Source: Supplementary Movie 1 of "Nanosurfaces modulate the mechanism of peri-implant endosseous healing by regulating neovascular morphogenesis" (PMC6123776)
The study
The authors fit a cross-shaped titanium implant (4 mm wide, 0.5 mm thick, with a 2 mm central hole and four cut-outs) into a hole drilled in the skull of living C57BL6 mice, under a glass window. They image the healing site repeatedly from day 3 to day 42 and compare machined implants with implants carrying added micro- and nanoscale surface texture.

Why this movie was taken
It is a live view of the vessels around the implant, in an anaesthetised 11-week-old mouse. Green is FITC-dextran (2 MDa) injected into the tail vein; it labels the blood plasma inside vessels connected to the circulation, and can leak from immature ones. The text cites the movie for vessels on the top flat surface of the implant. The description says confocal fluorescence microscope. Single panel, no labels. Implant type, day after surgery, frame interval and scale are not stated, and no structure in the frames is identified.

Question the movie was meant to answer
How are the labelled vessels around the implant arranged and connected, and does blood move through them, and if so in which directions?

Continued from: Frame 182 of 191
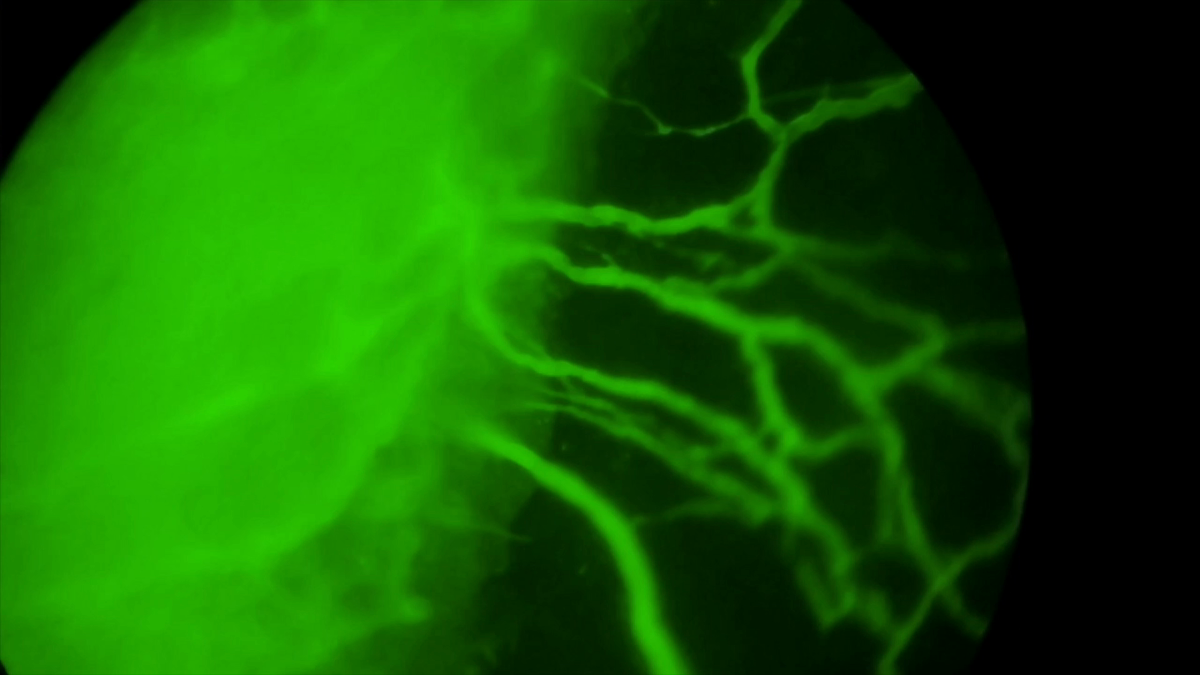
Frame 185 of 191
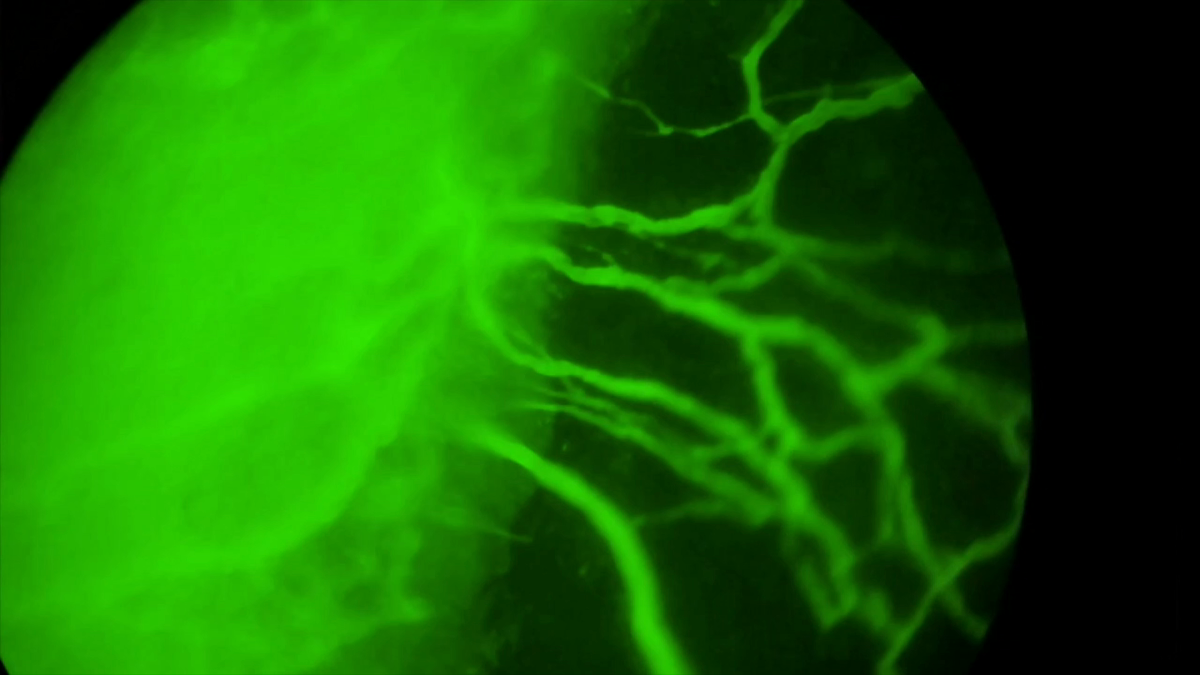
The vessels keep their courses and calibre, and plasma still fills every main branch. The tissue glow, the main vessels and the faint outer branches brighten together, mostly in the last frame. This again fits illumination or focus, because leaked 2 MDa dextran would build up gradually, and the tissue margin has not spread.

The added signal helps show how blood reaches the upper vessel. Beside the cross-link, the limbs enclose a tiny triangular gap. Bands in its lower limb move slowly into the upper vessel, and the stem from the outer fork feeds the upper limb as well as the hub. So incoming blood has two short paths around the gap into the upper vessel, while the rest continues to the cross-link. Farther out, where the vessel forks, a fine strand seems to leave one limb and run beside the other, with a short spur between them. This could be another small bypass, or simply a capillary crossing at a different depth. These features were already present, so none has just formed.

The pieces in the thin capillary between the upper pair have not moved.

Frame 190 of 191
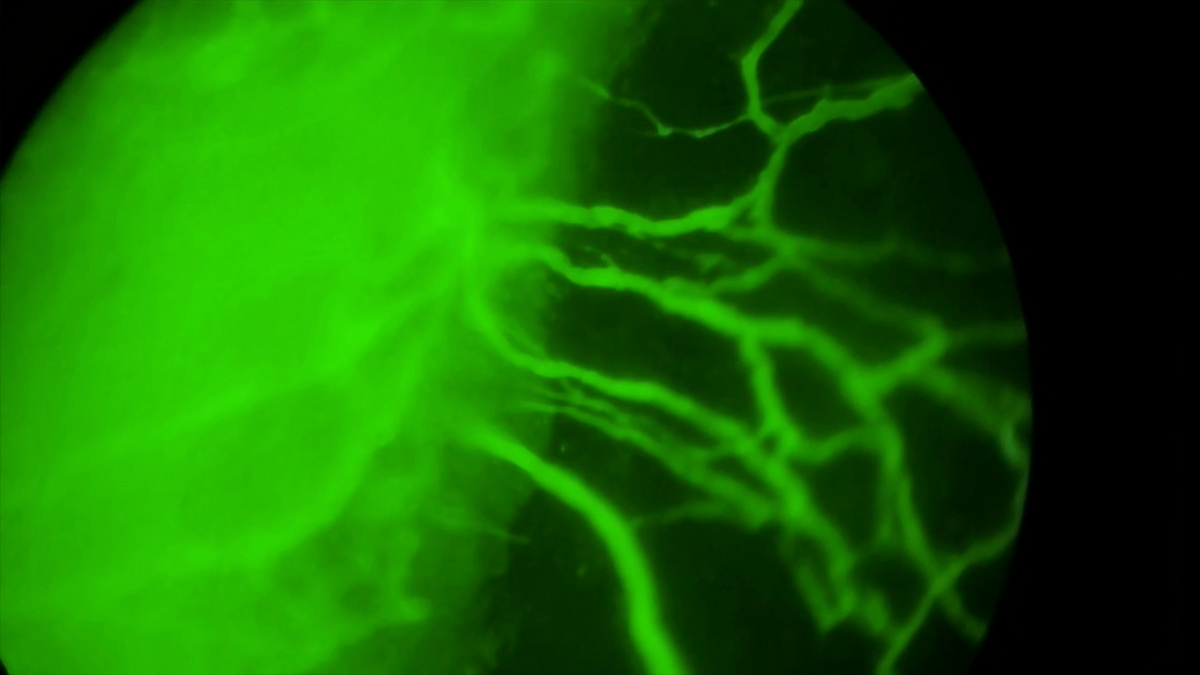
The vessels end this stretch with the same courses and calibre, still filled with plasma, while the bright tissue dims unevenly, most clearly toward its outer rim. Some frames here are almost exact repeats, so this stretch itself says little about flow. The tissue's internal bands stay in place and no dextran spreads outward from its margin, so illumination or focus still explains this better than leakage or clearance.

The arc's outer branch is slightly clearer where it nears the hooked end of the outer route at the field edge. That modestly supports a join there, though the contact remains at the limit of view.

The thin capillary between the upper pair still holds the same spur and specks. Taken together, the movie shows a perfused, branching and probably looped network with blood moving in both directions: inward from the outer branches through the upper, second and curved vessels to the bright tissue, and outward from it along fine strands below the curved vessel. That makes the larger vessels collectors relative to this network, but direction alone cannot prove them venules. The wide vessel, the outer route and the thin capillary show no movement I can follow.

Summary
Blood moves through a branching network around the implant, which injected FITC-dextran fills from frame 1 to frame 190. The larger vessels extend from the bright tissue over a dark area, probably the implant's flat top, where they fork and appear to rejoin. Dark and bright bands, probably cell-rich and plasma-rich blood, travel along many of them. The upper, second and curved vessels carry blood toward the bright tissue, fed by outer branches. Two fine strands below the curved vessel carry it the other way.

No vessel visibly sprouted, closed or clearly changed calibre. The tissue shifts slightly about every 14 frames. If that is breathing, the movie lasts only about 13 breaths, too short for remodelling; the frame interval is not stated. Shifting illumination or focus revealed far branches at frame 134 and an outer route by frames 151–162. Late in the movie vessels and dark spaces brightened together, and I found no clear fresh leakage, though older leaked dextran may contribute to the glow.

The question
The movie answers most of it. Frames 1, 134, 162 and 190 show side-by-side vessels that branch and probably form loops. Many contacts could still be overlaps in depth, especially inside the glow and at the field edge.

Blood moves in both directions. It enters from the upper vessel's outer fork and divides: part follows the upper vessel to the tissue, part crosses to the second vessel, and part goes out along the arc before turning back to the second vessel. The second vessel's far end and, from about frame 151, the curved vessel's end loops also feed inward. One fine strand runs from the tissue side through the tiny ring into the second vessel, joining outflow to return. Bands advance about three-quarters of a vessel width per frame in the upper vessel and more than two in the curved one; without scale or timing, true speeds are unknown. The wide vessel and outer route show no movement I can follow. Many outer branches gathering into a few larger vessels suggests venules, but does not prove it.

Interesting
1. The thin capillary between the upper parallel vessels holds broken dextran that stays in the same places throughout, while blood moves beside it. It could be a closing lumen, an unfinished sprout, or dextran held by cells. I am confident that the pieces do not move, but not why. An endothelial and macrophage label, re-imaged over days, would separate these.

2. A tiny ring joins the second vessel's side branch to the curved vessel, and a small triangular gap sits beside the upper vessel's cross-link (frames 112 and 185). Blood moves along limbs of both. Vessels might be splitting internally, or sprouts may have fused; in zebrafish, such pillars arise through sprouting, lumen expansion or folds (PMC10706262). Depth-resolved imaging repeated daily could show which.

3. The upper, second and curved vessels converge inside the glow and flow toward it (frames 111, 134 and 190). They may share a collecting trunk; I have good confidence in the direction, but low confidence in a true junction. Two-photon stacks would test the junction. A fresh dye bolus would test vessel identity: in mouse ear skin, 2 MDa dextran fills arterioles before capillaries and venules (PMC6048163).

